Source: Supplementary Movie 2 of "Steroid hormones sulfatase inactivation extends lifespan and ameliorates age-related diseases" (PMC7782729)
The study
The authors study sul-2, which encodes a steroid hormone sulfatase in the nematode Caenorhabditis elegans. They test what its loss, or a drug inhibitor of the enzyme, does to lifespan and to worm models of protein aggregation diseases.

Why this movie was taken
It is an example of the thrashing (swimming) assay in a Parkinson's disease model. The worms express human α-synuclein fused to YFP in body muscle (strain NL5901 background) and carry the deletion allele sul-2(gk187). They are at day 7, raised at 20 °C, with no drug mentioned. In the assay a worm is placed in a drop of M9 buffer, left 30 s to settle, and body bends are counted for 1 min; a bend is counted when the head crosses the body's long axis. The methods describe one worm per drop, but several are seen here. Single greyscale view, with no fluorescence shown; the large rounded outline is presumably the drop. Supplementary Movie 1 is the matching control with wild-type sul-2. Frame interval and scale are not stated.

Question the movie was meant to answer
How do α-synuclein worms lacking sul-2 move in liquid at day 7, for comparison with the control?

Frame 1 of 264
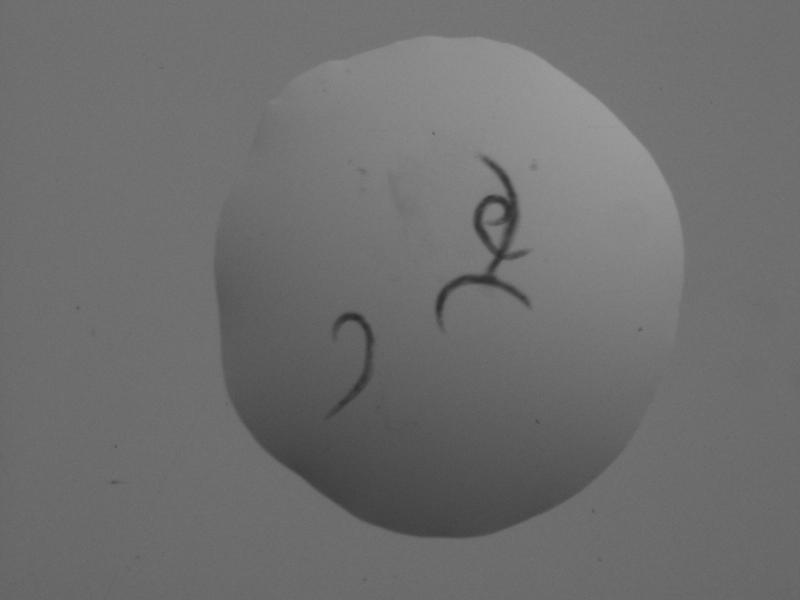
Four day 7 worms share the drop, each driven by body wall muscle running in dorsal and ventral strips from head to tail. In *C. elegans* generally, cholinergic motor neurons contract one side while GABAergic neurons relax the other. Alternating this pattern in liquid throws the body into C-shaped bends, roughly two per second in healthy young adults. Here the muscle itself carries human α-synuclein–YFP, which forms inclusions in this strain and, together with age, weakens movement. The aggregates cannot be seen in this unlabelled view, so bending is the functional readout. The worms also lack functional SUL-2, an enzyme predicted to remove sulfate from steroid hormones; its loss probably leaves more hormone sulfated, and the assay asks whether muscle performance changes as a result.

The neuromuscular system can evidently produce deep curvature: one isolated worm is hooked sharply at one end, another forms a broad arc, and a third is folded into a loop across a gently curved neighbour. The loop could be an extreme swimming bend or a coil, a posture that can reflect uncoordinated muscle activity; contact with the neighbour may also constrain it. A single posture cannot separate active bending from a held bend, so vigour and frequency remain unknown.

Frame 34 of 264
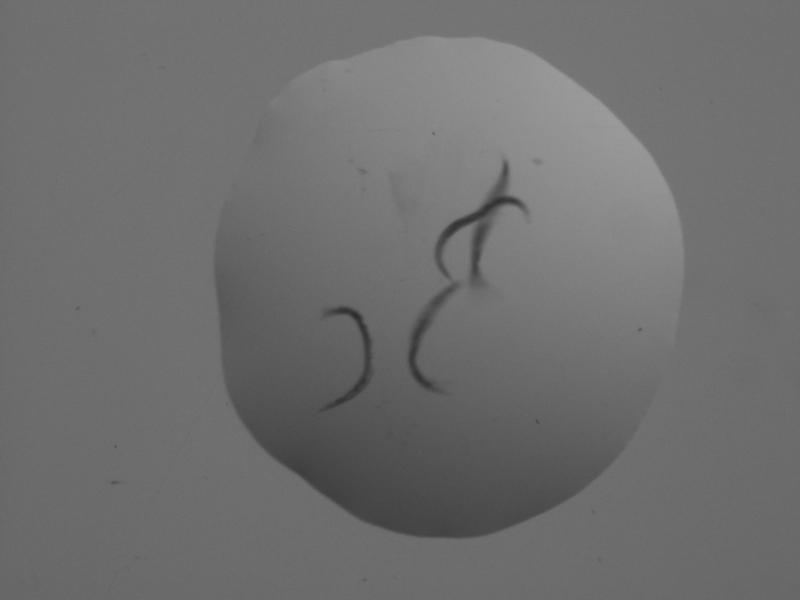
All four worms are thrashing actively, so the motor circuit is still alternating contraction between opposing muscle strips despite α-synuclein expression and age. The worm below the overlapping pair shows this best: it forms an arch, reverses, and returns to the arch three times, about every 8–14 frames, turning its long axis as it goes. Both muscle strips therefore bend it clearly from the start. Its midbody smears within single exposures, so the muscle is producing fast strokes.

The looped worm opens, curls tightly again within about 10 frames and then unwinds into a shallow S by the current frame. This answers the earlier question: the loop is a deep bend its muscles can release, not a fixed coil, although contact with its beating neighbour may contribute.

The isolated worm beats about half as fast. It opens its hook until nearly straight, then re-forms it on the same side about 20 frames after the first and relaxes it to a C, with no clear opposite stroke between. That suggests uneven output from its two muscle strips. Without a frame interval or the control, this establishes motility, not improvement.

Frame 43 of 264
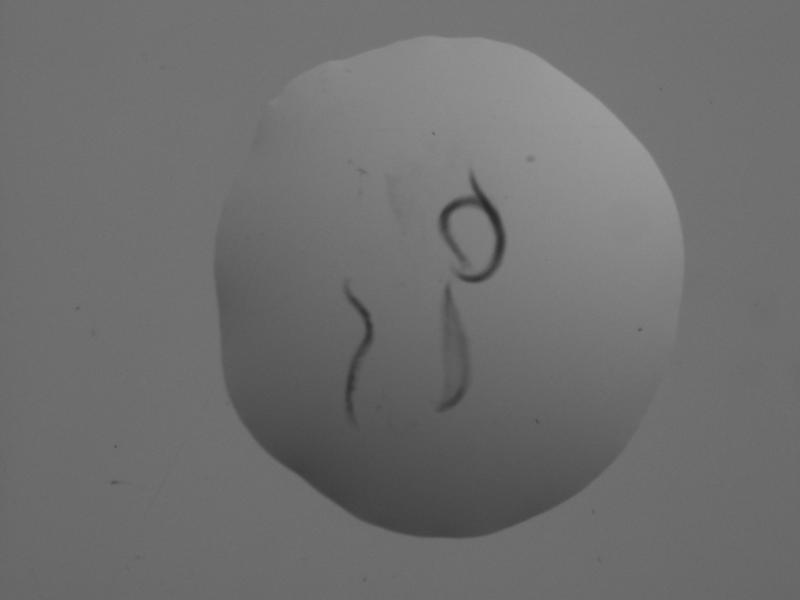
The bending rhythm continues, and three of the four worms switch sides over this short interval, so opposing dorsal and ventral muscles are still taking turns. The worm below the pair releases its C, sweeps its midbody across and bends the other way. Its midbody smears while the body narrows to near-points at the ends, as expected when the whole trunk bends as a unit. In the pair, one worm swings from one concavity to the opposite one, while its partner's S closes into an arc. Their facing arcs now outline a ring with a gap between their ends, so this ring is probably two overlapping bends, and the earlier "loop" may partly have been the same effect.

The isolated worm relaxes its hook more gradually, with little smearing, then takes an S-shape as one end curves the other way. That weakens the one-sided reading. Its slower stroke could reflect weaker muscle or simply a pause; worm-to-worm variation is also plausible.

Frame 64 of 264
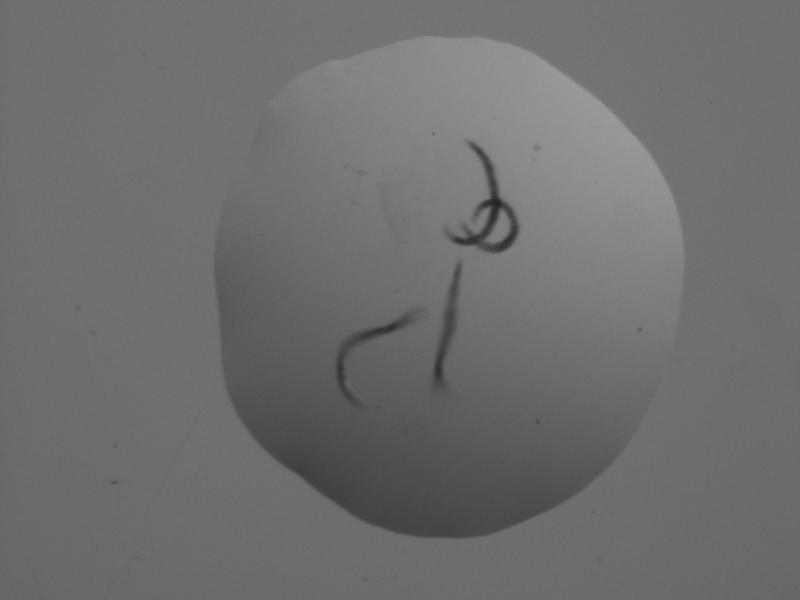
The isolated worm now hooks the other way, and it shows that its bends travel along the body. Its upper end, which had hooked to one side in both earlier bends, curls deeply to the opposite side, so both muscle strips can bend it strongly. The hook tightens with little smearing, then swings out fast enough to blur, leaving the main bend nearer midbody. This fits a wave passed between neighbouring motor neurons and muscles; the hooking end is probably the head, since forward swimming waves run head to tail. The slow build-up therefore may reflect rhythm rather than lost force, though its output is not measured.

The worm below the pair bends into a C, straightens and tilts the other way, then forms a C on the same side again. A full opposite C is not clear here.

In the pair, one worm beats across its partner while the partner stays bent to one side and tightens almost into a circle. Crossing bodies make tracing uncertain, but the earlier overlap explanation is weakened: a single worm probably forms most of this ring, through a sustained bend or brief coil.

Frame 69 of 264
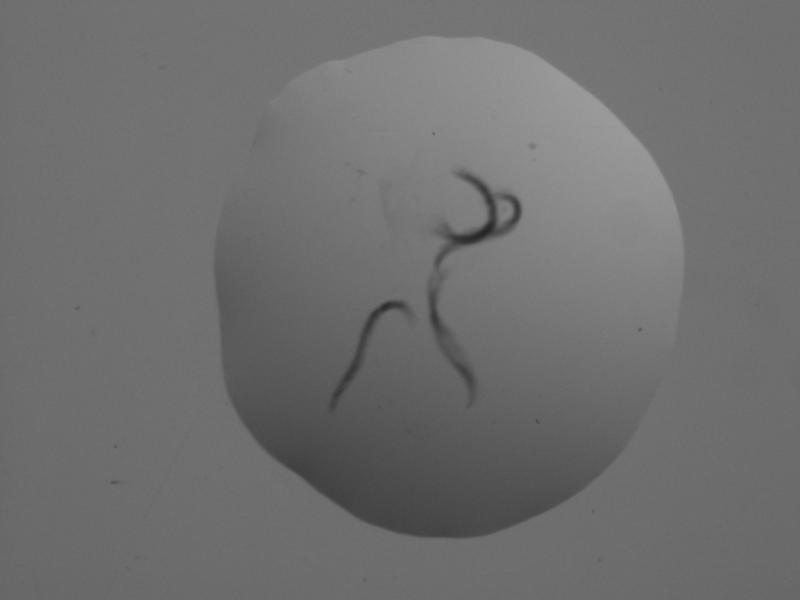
The near-circular worm in the pair releases most of its curl, so its muscles were holding a deep bend for a short time, not locked in a coil. It keeps the curl for most of the interval; then its free end swings toward the worm below and bends the other way, leaving only a hook at its opposite end. Its partner deepens from a gentle arc to a C.

The worm below builds a C from one end, then reverses that end's bend to become S-shaped, as expected when the opposing muscle strip takes over. The two worms probably touch or overlap here.

In the isolated worm the old bend fades out at one end while a new bend to the same side grows at the other. This supports a travelling wave, and the end starting the new bend is probably the head.

All outlines double together late on, suggesting blended exposures, so these abrupt releases are poor evidence of stroke speed.

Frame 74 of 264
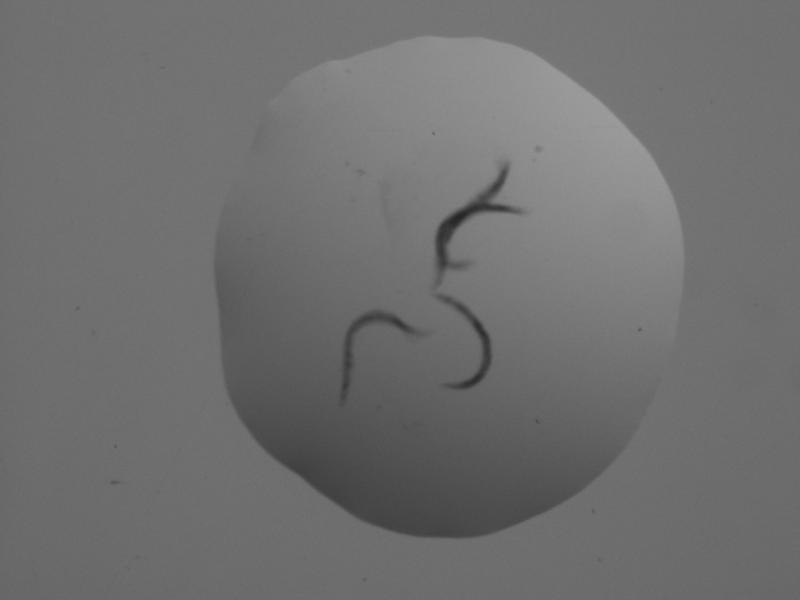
The swimming cycle moves to its next half-stroke in all four worms, with bends passing along the body rather than the worms flexing in place. In the isolated worm the hook travels from the presumed head into the trunk with little smearing, and the tip behind it begins to curve the other way. This strengthens the head assignment and shows the opposing muscle strip starting its turn before the earlier bend has left the body.

The worm below draws clear of the pair and converts its shallow curve into a full C on the opposite side. Its far half smears first, then sharpens as the C deepens, so the stroke is fastest midway.

In the pair, one worm's C opens and reverses. Its partner's end hook straightens while its other end curls, turning an S into a C. Both trunks now lie together and bend to the same side. Contact may be aligning their strokes, as reported for crowded swimming worms, but this could be coincidence, and crossing bodies leave their identities uncertain.

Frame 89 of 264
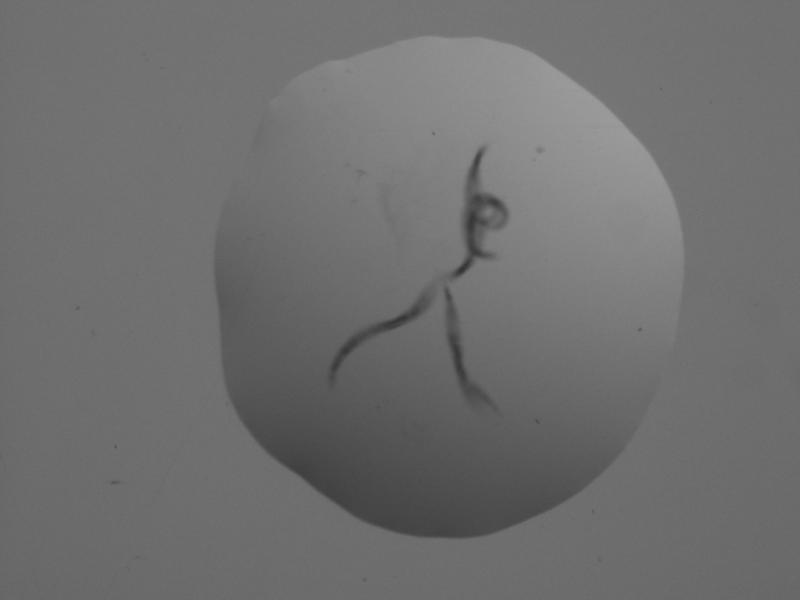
Three of the worms run through about one swimming cycle, while the fourth holds a deepening curl at one end. In the isolated worm, the trunk bend moves toward the far end. A fresh hook then forms on the same side at the presumed head, grows into an arch and travels the same way, returning the body to a similar S-shape about 12 frames later. This is faster than its first hooks, which came about 20 frames apart. The opposite bends between these are shallow, so one muscle strip dominates for now; it is the strip opposite to the one behind the first hooks, so neither side is permanently weak.

The worm below repeats a C on one side without a clear opposite C. Each bend starts at the end farther from the pair, probably the head, and moves inward; only now does that end swing the other way.

In the pair, one worm tightens its end from an open hook to a small ring while its partner beats across it. The sustained curl could reflect uneven muscle activity or contact. Their trunks separate and realign, which weakens the idea of contact-locked strokes. Without a frame interval, this cycle gives no rate.

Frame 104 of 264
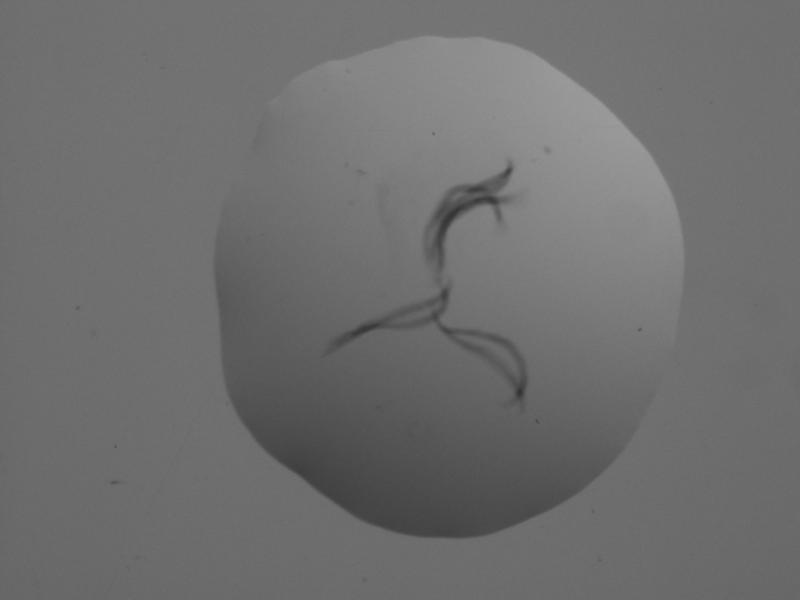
All four worms keep swimming, and the worm below the pair now shows a full two-sided stroke after a stretch of beats mainly to one side. Its midbody sweeps across fast enough to smear, it forms a deep C, then passes through a nearly straight posture into an equally clear C on the other side. By the current frame it is swinging back.

The once-isolated worm, now close to that worm, hooks its presumed head. The bend becomes a mid-trunk arch and fades toward the other end until the trunk is almost straight. About 10 frames after the hook began, the head starts to curve to the opposite side, so the second muscle strip takes its turn once the first wave has left the body. The wave is regular, and it is not confined to one side.

In the pair, the small ring opens, then two bodies cross with facing arcs, so overlap forms at least part of the later ring. Both finally bend to the same side, probably after the curled worm relaxes. Doubled outlines suggest blended exposures, so fine timing and their identities stay uncertain.

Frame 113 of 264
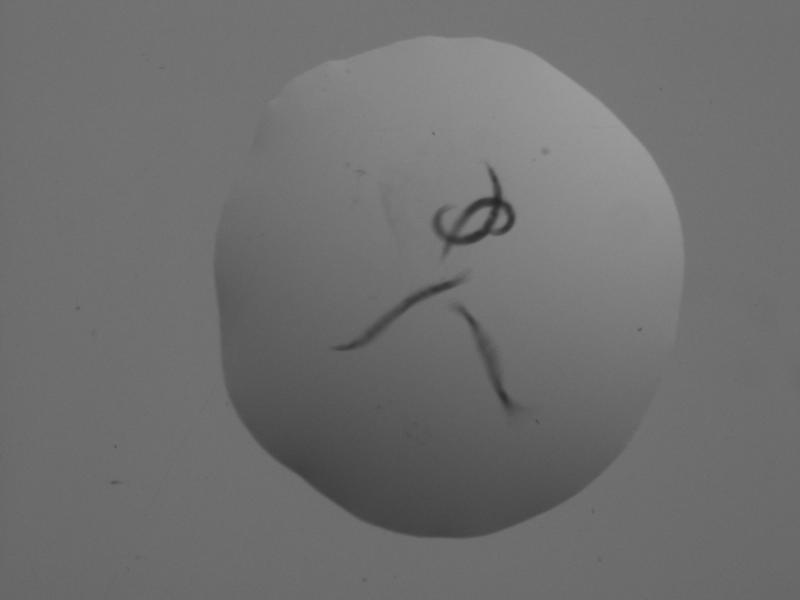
The motor circuits carry all four worms into another half-stroke, and the two unpaired worms show bends travelling from opposite ends. In the one reaching toward the pair, a deep bend moves away from that end and fades near the far tip, while the leading end has already begun to curve the other way. Its neighbour holds and tightens a hook at the end farther from the pair, broadens it into a C, then unwinds almost straight with its midbody smearing. The delayed release followed by a fast sweep suggests the opposing muscle strip takes over along much of the trunk.

The paired worms straighten together, then hook at opposite ends, probably forming two facing, crossed Cs. If that tracing is right, one reverses its bend while the other returns to the same side, further weakening contact-locked strokes. The current ring is therefore best explained by overlap, not a single coiled worm.

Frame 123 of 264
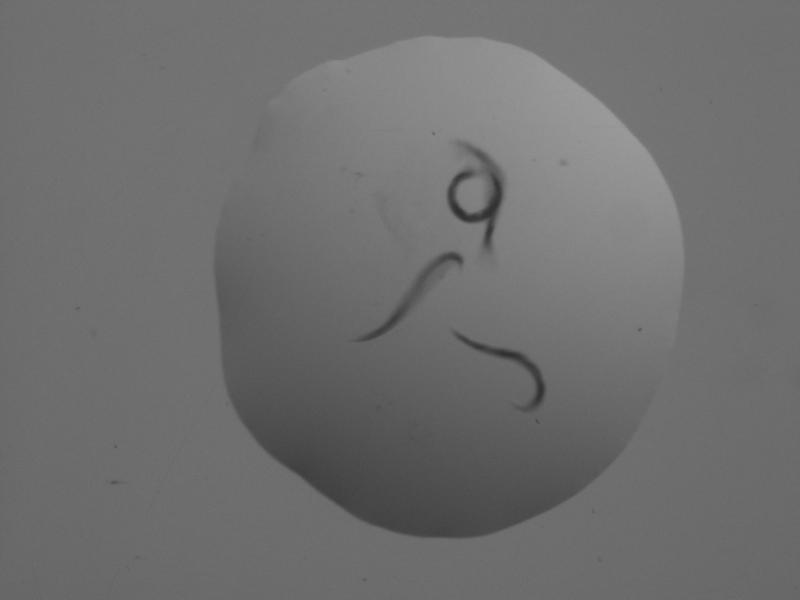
The motor circuits bring three of the worms through clear side-to-side reversals, while the fourth probably returns to a tight curl. The worm reaching toward the pair hooks its leading end, probably the head; the bend moves into mid-trunk and fades toward the far end as the head forms a tight hook on the opposite side. Its opposing muscle strips can therefore both bend the head strongly, so no single side dominates here, although this new bend has not yet travelled along the trunk.

Its neighbour forms a C, sweeps through a nearly straight, smeared posture and then hooks the far end the other way, so the switch is quick and the new bend builds more gradually.

The paired worms change slowly while crossed, then shift abruptly. One now swings open as an arc, apparently leaving its partner as a nearly closed ring. Overlap explained the earlier ring, but this one is probably a single curled worm; contact or uneven muscle activity could contribute.

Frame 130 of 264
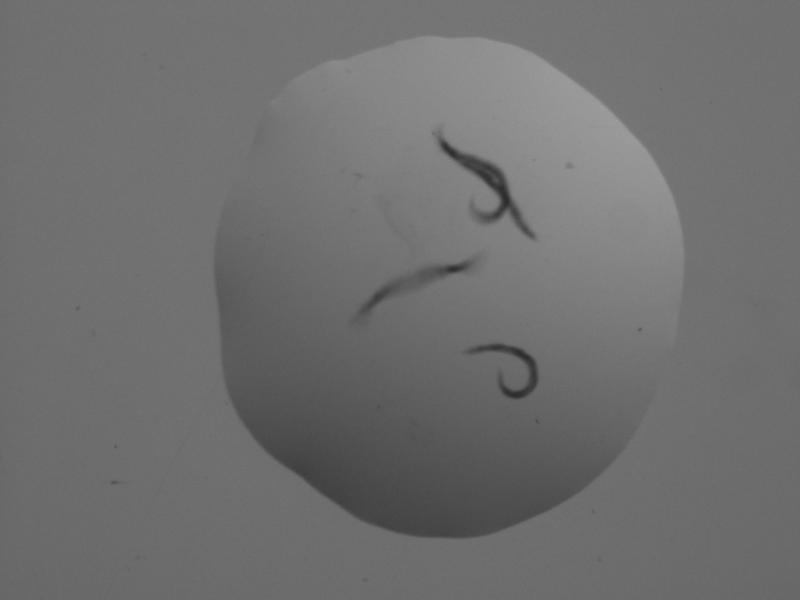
The opposing muscle strips carry three worms into reversals, while the fourth builds a deep bend. In the pair, the ring opens from the top into a U as its partner's trunk swings across it, so a single curled worm did form most of it, and its muscles release the curl within a few frames. Both trunks then line up nearly straight, their free ends smearing apart; one end probably opens outward as the other hooks the opposite way, though crossing hides which is whose.

The worm next to the pair passes its tight head hook into the trunk as an arch, then whips nearly straight with its midbody smearing. The bends before it, to the other side, travelled the same way, so one-sided dominance looks unlikely here.

The lowest worm tightens its hook slowly and sharply into a C. Slow build-up and fast release recur in several worms, perhaps because the motor rhythm holds contraction before switching sides.

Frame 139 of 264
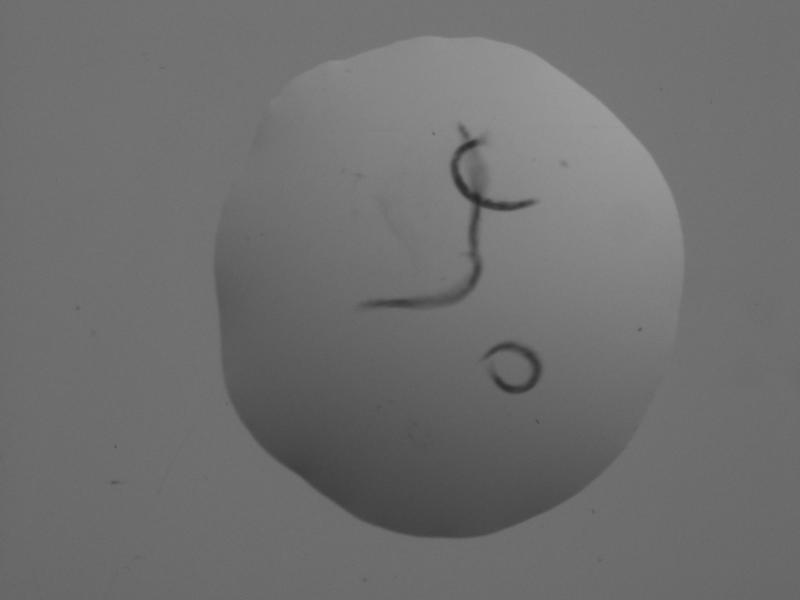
The paired worms drive opposite half-strokes while crossed. One sweeps its smeared trunk across its partner into a deep C and holds it. The other, bent the opposite way, unwinds its hooked lower end and straightens, its upper trunk smearing. Their ring was therefore two facing arcs, and it opened when only one worm released its bend.

The worm beside them forms a U, and the bend shifts toward its far end as the leading part straightens. Its leading end then turns sharply back to the same side, giving an L, with no clear opposite bend between. It now meets or overlaps the unwinding worm's free end, so touch could have influenced this stroke, but that is a guess.

The lowest worm slowly curls into an almost closed ring as contraction on one side spreads over most of its body. It touches no other worm, so such curls do not require contact; prolonged motor drive or slow muscle relaxation are possible causes.

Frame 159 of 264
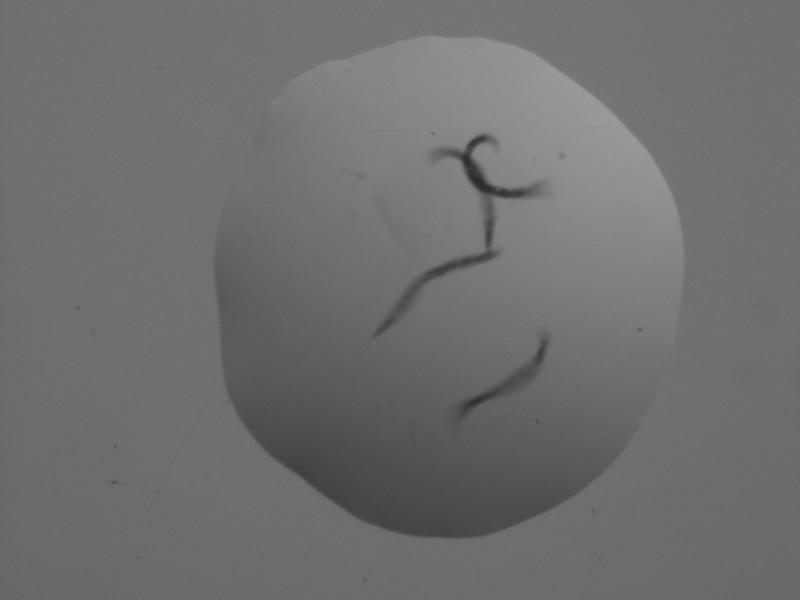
The lowest worm's muscles release the near-ring quickly: its trunk smears open within about three frames and is straight soon after. As it opens, its presumed head, the end farther from the pair, flexes shallowly the other way, so the opposing strip probably helps to end the curl. This argues against slow muscle relaxation and favours prolonged motor drive as the cause of the curl. The same end then hooks back to the original side. That bend spreads into a C and tightens to a U before the trunk whips open again, about 17 frames after the first release. No opposite C forms between the two, so the opposing stroke is present but weak.

The worm beside the pair keeps its leading end hooked to one side, partly relaxing and tightening it again, apparently without completing the reversal. Its midbody then sweeps across into a shallow opposite bend as the leading end meets the pair, so the opposing muscle strip takes over late.

The pair lie as two shallow facing arcs and change little for several frames, while the lowest worm continues bending. They then hook their ends and cross, so their motor output pauses briefly but is not lost.

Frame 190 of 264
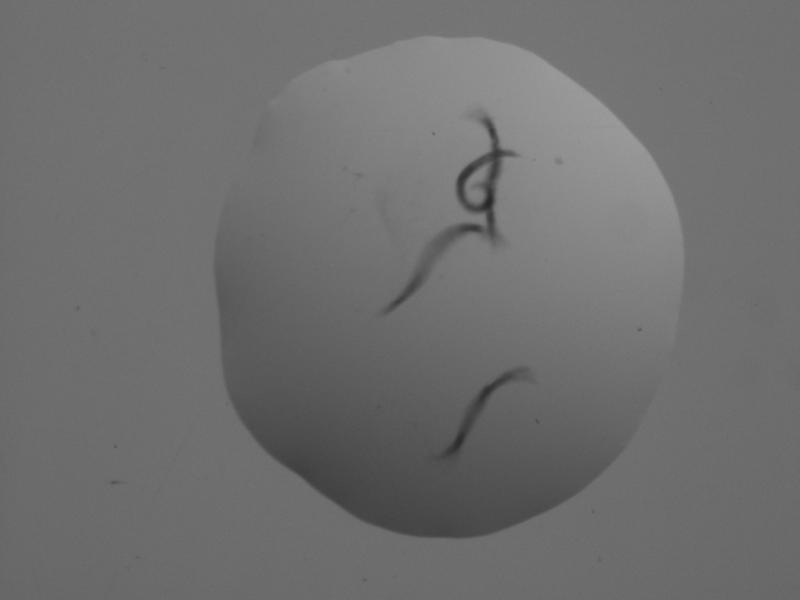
The two worms outside the tangle now swim in a regular, two-sided rhythm, so their motor circuits are alternating both muscle strips. The lowest worm forms a U, relaxes and curves the other way, forms a second deep bend about 11 frames after the first, then reverses into a shallower opposite C. Its opposing strip therefore does take over, although one side still bends deeper. The end farther from the pair starts each new bend while the old one lingers elsewhere, supporting its identification as the head.

The worm beside the pair repeatedly turns its leading end from side to side, also returning about every 10–11 frames. The held hook seen earlier was therefore temporary.

The pair cross as tight rings, open together into two facing arcs, then curl into nested Cs on the same side. One now straightens while its partner winds one end into a small spiral. These muscles can still release deep curls, but coiling recurs; uneven motor drive or contact could contribute.

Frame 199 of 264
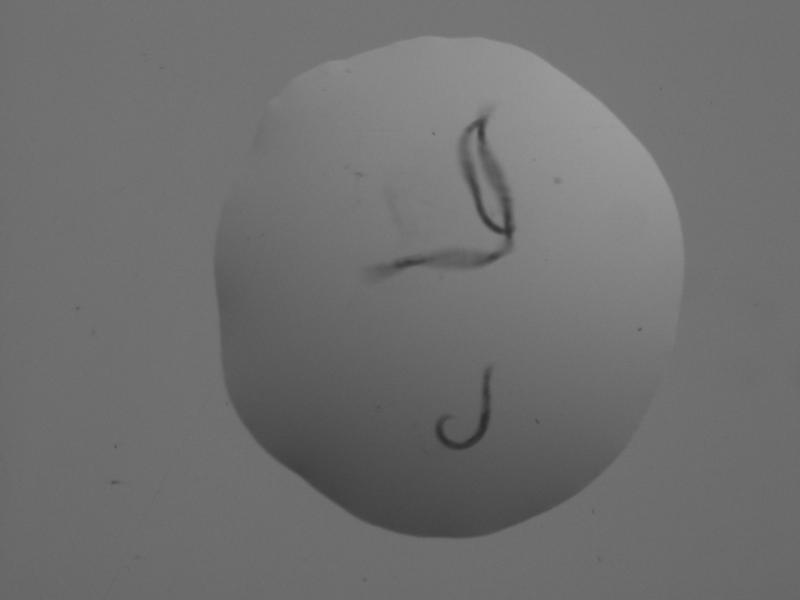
The curled worm in the pair lets go of its spiral, so its motor circuit again ends a deep one-sided contraction rather than locking into it. The curl holds for about three frames while the partner's upper end hooks and begins to straighten; it then smears open and becomes a long, shallow arc facing the partner. The partner's end completes that movement before the curl has fully opened, so contact does not simply couple their strokes.

The lowest worm starts a new hook at its presumed head and tightens it for several frames while the opposite bend at the other end fades. This repeats its slow build-up, with both muscle strips active in different body regions.

The worm beside the pair passes an arch toward its far end, straightens, then bends its leading end to the same side again before that end swings the other way. No clear opposite bend separates the two arches, so its alternation is less regular than my last note suggested, though a brief reversal could have been missed.

